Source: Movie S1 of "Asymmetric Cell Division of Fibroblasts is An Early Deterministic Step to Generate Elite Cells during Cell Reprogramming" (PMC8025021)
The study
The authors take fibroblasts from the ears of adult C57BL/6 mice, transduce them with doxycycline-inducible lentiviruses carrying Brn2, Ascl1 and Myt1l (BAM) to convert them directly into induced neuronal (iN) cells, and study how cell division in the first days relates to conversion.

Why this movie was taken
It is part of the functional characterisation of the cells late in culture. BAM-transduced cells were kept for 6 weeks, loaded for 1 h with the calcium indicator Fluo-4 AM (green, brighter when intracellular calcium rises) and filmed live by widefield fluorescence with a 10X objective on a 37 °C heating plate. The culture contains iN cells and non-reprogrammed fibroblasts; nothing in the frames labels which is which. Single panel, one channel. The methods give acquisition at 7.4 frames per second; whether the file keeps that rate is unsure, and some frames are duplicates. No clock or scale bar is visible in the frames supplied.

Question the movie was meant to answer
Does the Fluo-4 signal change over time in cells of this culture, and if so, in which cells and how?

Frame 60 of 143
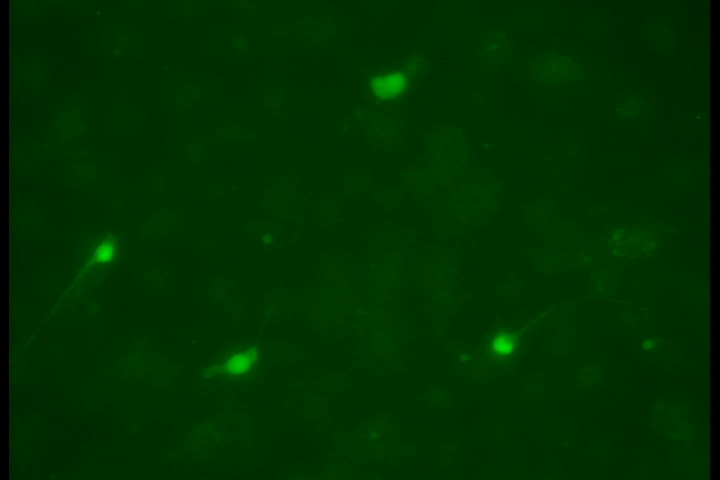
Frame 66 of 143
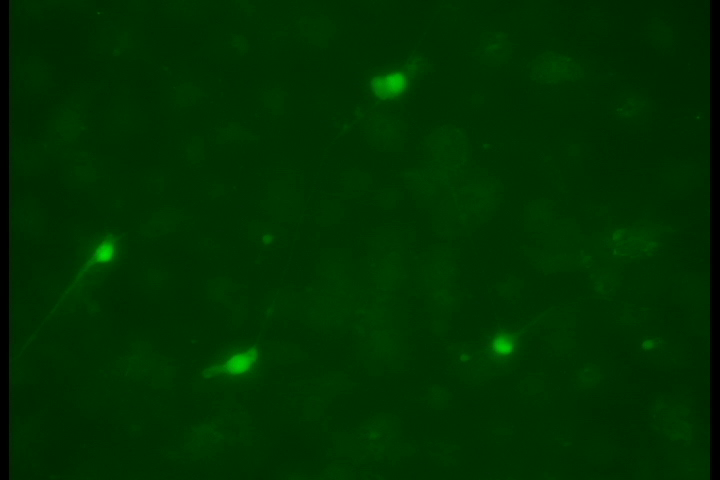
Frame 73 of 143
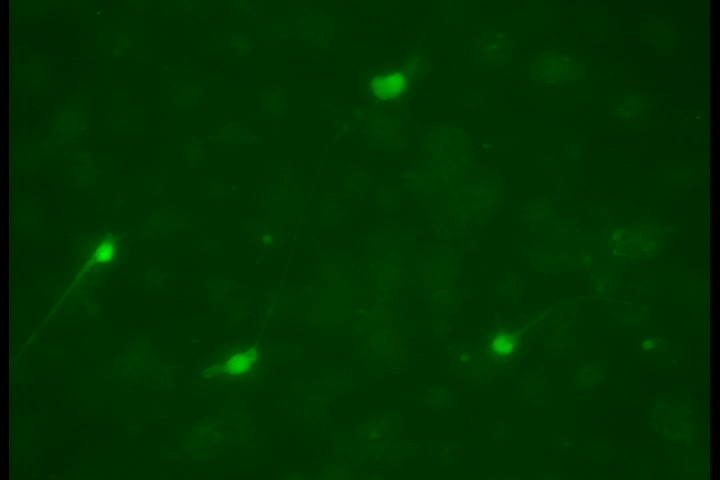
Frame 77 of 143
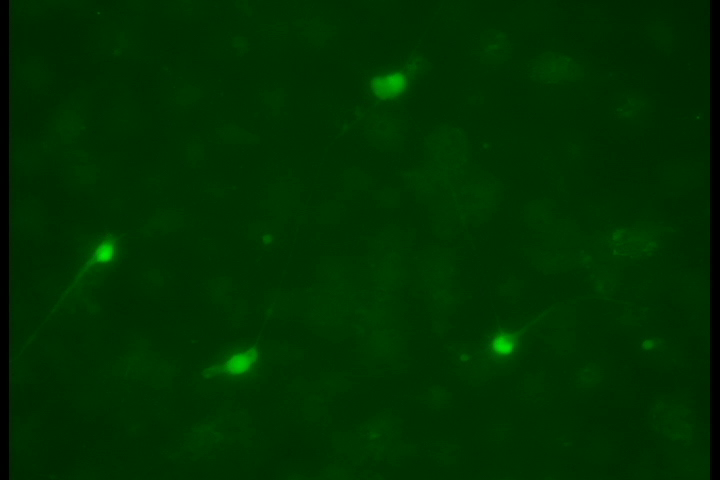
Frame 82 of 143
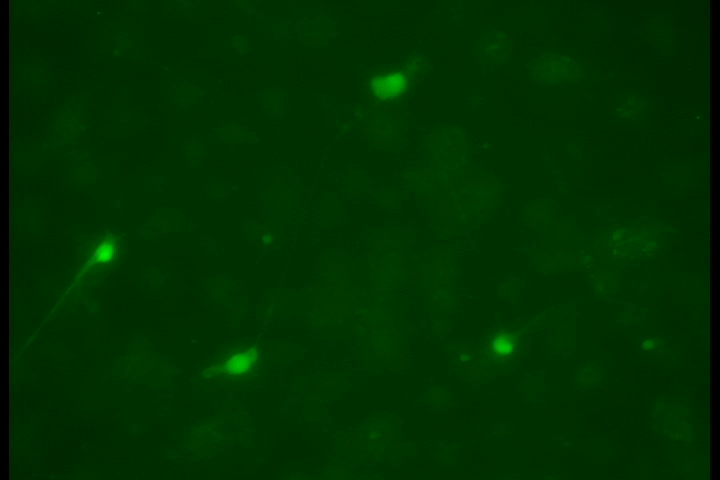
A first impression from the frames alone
The fine strand near the short-process cell sharpens with the rounded cell, so it may belong to or be driven by another neuron. The strand becomes easier to trace near 73, 90 and 128, close to rounded-cell onsets, while the short-process soma has its own unrelated rhythm. Averaged images noted earlier suggest strands from the rounded cell toward the two-lobed body and on to the short-process cell. Two processes running together, one an axon of the rounded cell, would explain why one apparent neurite carries two rhythms. If so, calcium reports an axon path that the static image does not assign. The long-process cell also rises near those times, so the driver is not settled, and the signal is near the noise.

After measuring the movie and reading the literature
One nerve-like cell's rhythm appears in another
In one film of skin cells turned into neurons, a hair-thin strand and one end of a cell brighten each time a distant round cell does, while that cell's other end keeps its own faster beat; the two cells may be connected, but this was not tested.

What would prove a connection, namely dye filling, axon staining, paired recording and blockers, cannot be run on this film, and timing gives no direction: both strands peak at zero lag with the rounded cell. What follows is one movie, one pair of cells and seven cycles.

The first reader suspected that a hair-thin strand near the short-process cell brightens with a distant rounded cell. It does. After removing 25 repeated frames, the averaged image resolves one strand from each cell, both reaching the two-lobed body. At 7 of 7 rounded-cell onsets the left strand gains contrast over its flanks, about 8% on average, as does the right strand; a third fibre does so at 2 of 7. With the ends cut it remains 7 of 7, one of them zero, but the middle third alone is 5 of 7. Shifted copies of the left path and static texture show no such signal, and both halves of the movie agree. Single frames are near noise; frame 57 shows nothing.

The claim that the short-process cell has an unrelated rhythm is half right. Its left process beats fast on its own (r 0.12). Its right edge and upper-right pole carry that beat plus the rounded cell's slow one, rising at 7 of 7 onsets. Because I first chose this region from a map, I repeated the test with pixels chosen in one half and tested in the other: r 0.92 and 0.85, against at most 0.30 for shifted references. The lobed and long-process somata fail the same test, and the long-process cell does not drive the strand.

A functional link from the rounded cell to one side of the short-process cell is the best reading, but it is inferred. An axon descending the left strand is favoured because the strand carries less of the short cell's own rhythm than the pole would predict (bootstrap 0.018). Against it, one segment is silent, another has own rhythm, the strand matches the driven pole as well as the rounded cell, the two strands share nothing beyond the common rhythm, and the pole signal is far too large for a bare axon. The strand may be the short cell's own driven neurite, or both cells may share an unseen input.

The paper does not discuss this; Fig. S8A plots all blocks unlabelled. The nearest opened paper shows gap-junction-coupled oscillations across human neuron cultures; a rhythm confined to one side of a cell was not found in nine searches, several off-topic. It is a modest, testable case of a known kind.

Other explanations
1. The left strand is the short cell's own neurite, reporting a pole driven by a synapse or gap junction. For: it leaves that pole, its first third carries both rhythms (p 0.009 each), amplitude falls away from the short cell, the slow part fits equally well. Against: its middle has less own rhythm than the pole predicts (0.018). About 30%.
2. Shared input from an unseen cell, or another cell's neurite over the short cell, with no link to the rounded cell. For: neurites leave the field; no lag. Against: 7 of 7 cycles of unequal interval, strands leading between the cells. About 25%.
3. Light spill, codec, focus or bleaching. For: global background follows the rounded cell at 0.1%. Against: flank subtraction, shifted paths, a silent fibre (2 of 7), static texture r 0.06, no such signal in two other bright somata by the same held-out test. Under 5%.
4. Chance agreement of independent oscillators. Only seven cycles, so shift tests reach no lower than p 0.009-0.018; against it, held-out r 0.92 and 0.85 versus at most 0.30. About 2%.
5. Long-process cell as driver: rejected (r 0.02; 3 of 7).

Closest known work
Nearest opened: PMC12607754 (passages): human LUHMES neurons whose synchronous calcium oscillations are lost with gap-junction blockers while each cell stays active, and synaptic blockers have no effect. Same: slow calcium rhythm shared between young neurons in culture. Differs: drug/ion-induced, whole-culture synchrony, whole-cell ROIs, not fibroblast-derived. PMC4021617 (opened, passages): marmoset iN cells from fibroblasts with Fluo-4; evoked, TTX-blocked rises; same cell kind and dye, no pairwise or neurite analysis in the passages read. PMC6821494 (opened, passages): branch-specific dendritic calcium in mouse cortex; same idea of divided compartments. PMC6664352 (opened, passages): review that axons, dendrites and soma report different calcium events. PMC4685145 (opened, passages): urine-derived iN cells with synaptophysin, no such imaging found. PMC6739638 (abstract only): synchronous and non-synchronous calcium in organoid-derived networks. Left as new: in one pair of iN cells, another cell's rhythm confined to one side of a cell and to a strand leading there.

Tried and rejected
Whole short soma as an independent regressor (collinear with the rounded cell, r 0.59; replaced by its left process). With that collinear regressor, the left strand's distal half showed no separate rounded-cell term (+0.017 [-0.010, +0.051]) and followed the short soma instead, which is why the left process was needed. Long-process and lobed cells as drivers (left strand r 0.02 and 0.16). Faint third fibre as part of the path (no signal). Averages on the short cell's own events along the strand (mean within its error). Propagation delay (none resolvable). Beads are not uniform: (270,312) follows mainly the short cell, (345,127) is mildly negative with both, (326,150) weakly both. Two bright spots off the strand, (267,240) and (309,290), follow the short cell only.

